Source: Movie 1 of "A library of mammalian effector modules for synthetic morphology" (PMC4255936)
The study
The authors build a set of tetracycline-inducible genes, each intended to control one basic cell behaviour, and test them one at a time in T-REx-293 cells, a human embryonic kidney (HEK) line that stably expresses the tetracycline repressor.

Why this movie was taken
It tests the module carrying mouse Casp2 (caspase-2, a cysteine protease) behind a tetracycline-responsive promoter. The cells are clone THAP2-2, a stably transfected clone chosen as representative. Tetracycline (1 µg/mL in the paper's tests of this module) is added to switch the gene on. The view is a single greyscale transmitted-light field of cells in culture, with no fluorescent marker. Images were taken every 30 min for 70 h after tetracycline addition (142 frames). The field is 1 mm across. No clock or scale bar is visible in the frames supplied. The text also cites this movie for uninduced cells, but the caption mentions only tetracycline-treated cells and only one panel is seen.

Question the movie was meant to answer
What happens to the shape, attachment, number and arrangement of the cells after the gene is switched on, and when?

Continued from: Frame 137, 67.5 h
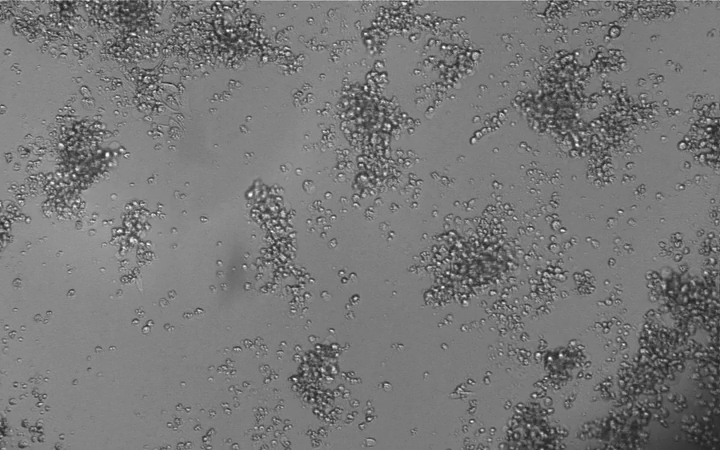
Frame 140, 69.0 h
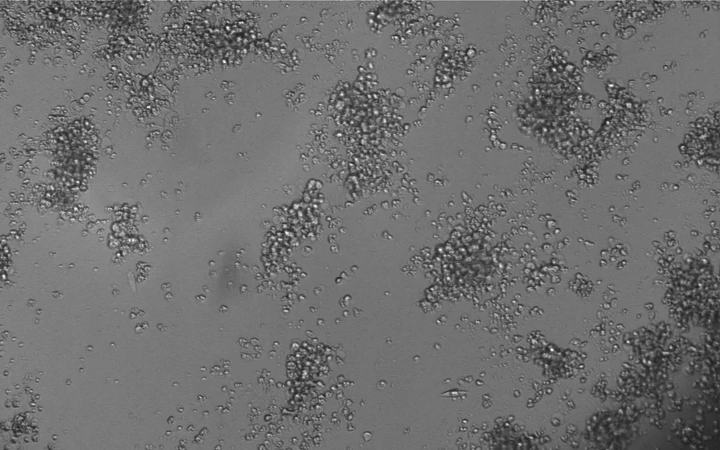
The islands now behave mostly as loosely anchored aggregates: their cells still cling to one another, but the substrate no longer holds many of them in place. The left island splits into two lobes at 68.0 h, and they are back together by 68.5 h, too quick and reversible for ordinary cell migration. The arch's raised tip leans left, then swings to the opposite side by 69.0 h, and the loose row of round cells beside the upper-right island bends. These movements are probably passive. Surviving junctions, or simple stickiness between dead cells, could hold such pieces together.

A few cells remain anchored. The re-spread cell near the lower centre draws out into a clear spindle by 69.0 h while most of the round debris beside it moves away, so its adhesions and cytoskeleton are working. The flat spindle below the left cluster stays put while the round cells beside it shift, but it shows no activity of its own. Beneath the upper-left mass, stretched processes remain, though fainter at this focus. At 69 h, the probable caspase-2-driven elimination is extensive but incomplete.

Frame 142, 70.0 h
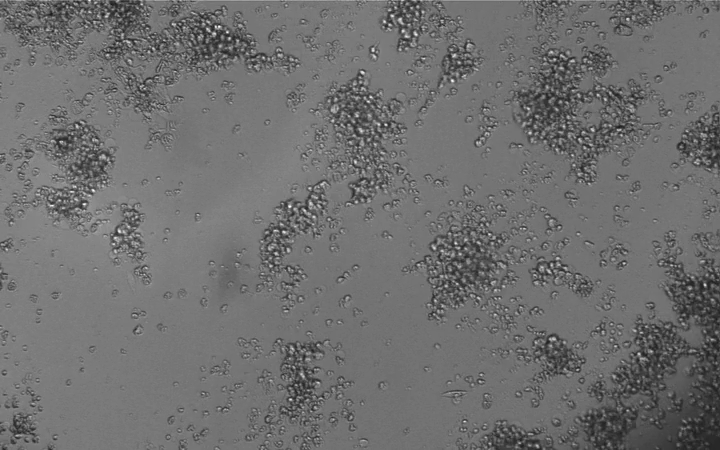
At 70 h the culture is mostly rounded cells and debris held in loosely anchored islands, with a few attached cells. The left island kinks at its waist and its lobes turn against each other, while the middle-left arch bends further over. The upper-right island's detached arm swings back, nearly closing its cleft. These pieces change direction within half an hour, so they are probably drifting passively, held by remaining junctions or sticky dead cells.

The re-spread cell near the lower centre stays flat and elongated, and thin processes persist beneath the upper-left mass; these are the likeliest survivors, perhaps with low Casp2 expression or resistance. The flat spindle below the left cluster has kept its place and outline since about 47 h, so it may be alive or a dead cell still stuck down.

Over the whole movie, cells close gaps until about 8 h and hold cover until about 15 h, retract field-wide from then, and die widely from about 21–25 h. Open substrate stops growing at about 44 h; afterwards islands mainly rearrange. This order fits caspase-2 accumulating to a lethal dose, but without an uninduced panel of this clone, crowding or starvation cannot be excluded.

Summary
Tetracycline releases the repressor from the Casp2 promoter, so cells can make caspase-2 precursor. From other work, crowded precursors dimerise and activate, and executioner caspases then dismantle adhesions and cytoskeleton. The movie shows only the cells' behaviour, so the link to caspase-2 is inferred.

The cells first crawl and close gaps, cutting open substrate from about 11% to 3–4% by 8 h, and hold that cover until about 15 h with only scattered deaths. They then retract field-wide into cords and clumps around smooth holes (17.9 h), as expected when actomyosin tension outpaces substrate grip. From about 21–25 h the clumps turn granular and refractile bodies multiply, as widespread death begins; loose bodies accumulate mainly from about 30 to 42 h. Surviving stretched cells still hold a network under tension at 34.8 h, but its links snap and recoil. By 52.6 h mostly rounded cells form separating islands, and some pale balloons suggest secondary lysis. By 70 h the islands are loosely anchored, several drifting or pivoting passively, and a few flat cells remain, including one that re-spread after about 63 h. Uneven timing fits cells reaching a lethal dose at different moments.

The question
The cells change from flat, polygonal or spindle-shaped (0 h) to elongated and drawn into cords (17.9 h), then mostly round and granular (34.8–52.6 h). Attachment weakens from about 15 h and is largely lost by 52.6 h. Open substrate grows fastest during retraction, from about 3% at 15 h to 17% at 25 h, reaches about 30% by 44 h, then changes little; living cells cannot be counted without a viability marker. The arrangement passes from sheet to cords, then to isolated islands (70 h).

The movie answers what happens and when clearly, but the cause only partly. In the companion movie, parental cells given tetracycline keep a continuous, advancing sheet from 6 to 18 h, so the drug alone is unlikely to cause the early retraction. That is a different assay and ends before the deaths here. Without an uninduced panel of this clone, crowding or starvation could contribute, and morphology alone does not establish apoptosis or caspase-2 activity.

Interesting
1. Field-wide retraction begins about 6 h before the main rise in refractile, dying-looking cells, though the two overlap. Sublethal caspase activity could weaken adhesion or raise contractility, or crowding could. The order is clear; the cause is uncertain. Image uninduced cells and tetracycline-treated parental cells at matched density for 70 h, with a caspase reporter, and add caspase or ROCK inhibitors.

2. One rounded, refractile cell near the lower centre flattens from about 63.5 h and draws out into a spindle by 69 h, so rounding there did not mean death. Casp2 may be silenced or low in it, or it may resist. Re-spreading is clear; the explanation is a guess. By contrast, a flat spindle below the left cluster keeps its outline and place from about 47 h and may not be alive. Stain attached cells for caspase-2 and viability, or regrow survivors and re-induce: resistance or silencing should persist, whereas chance low expression should not.

3. Rounded cells cling together long after losing substrate grip, and whole islands pivot. Cell–cell junctions may outlast substrate adhesion, or dead cells may stick through released DNA. Cohesion is clear, its basis unknown. Combine viability and cadherin staining with calcium chelation or DNase: chelation should loosen cadherin-held islands, DNase those held by DNA.

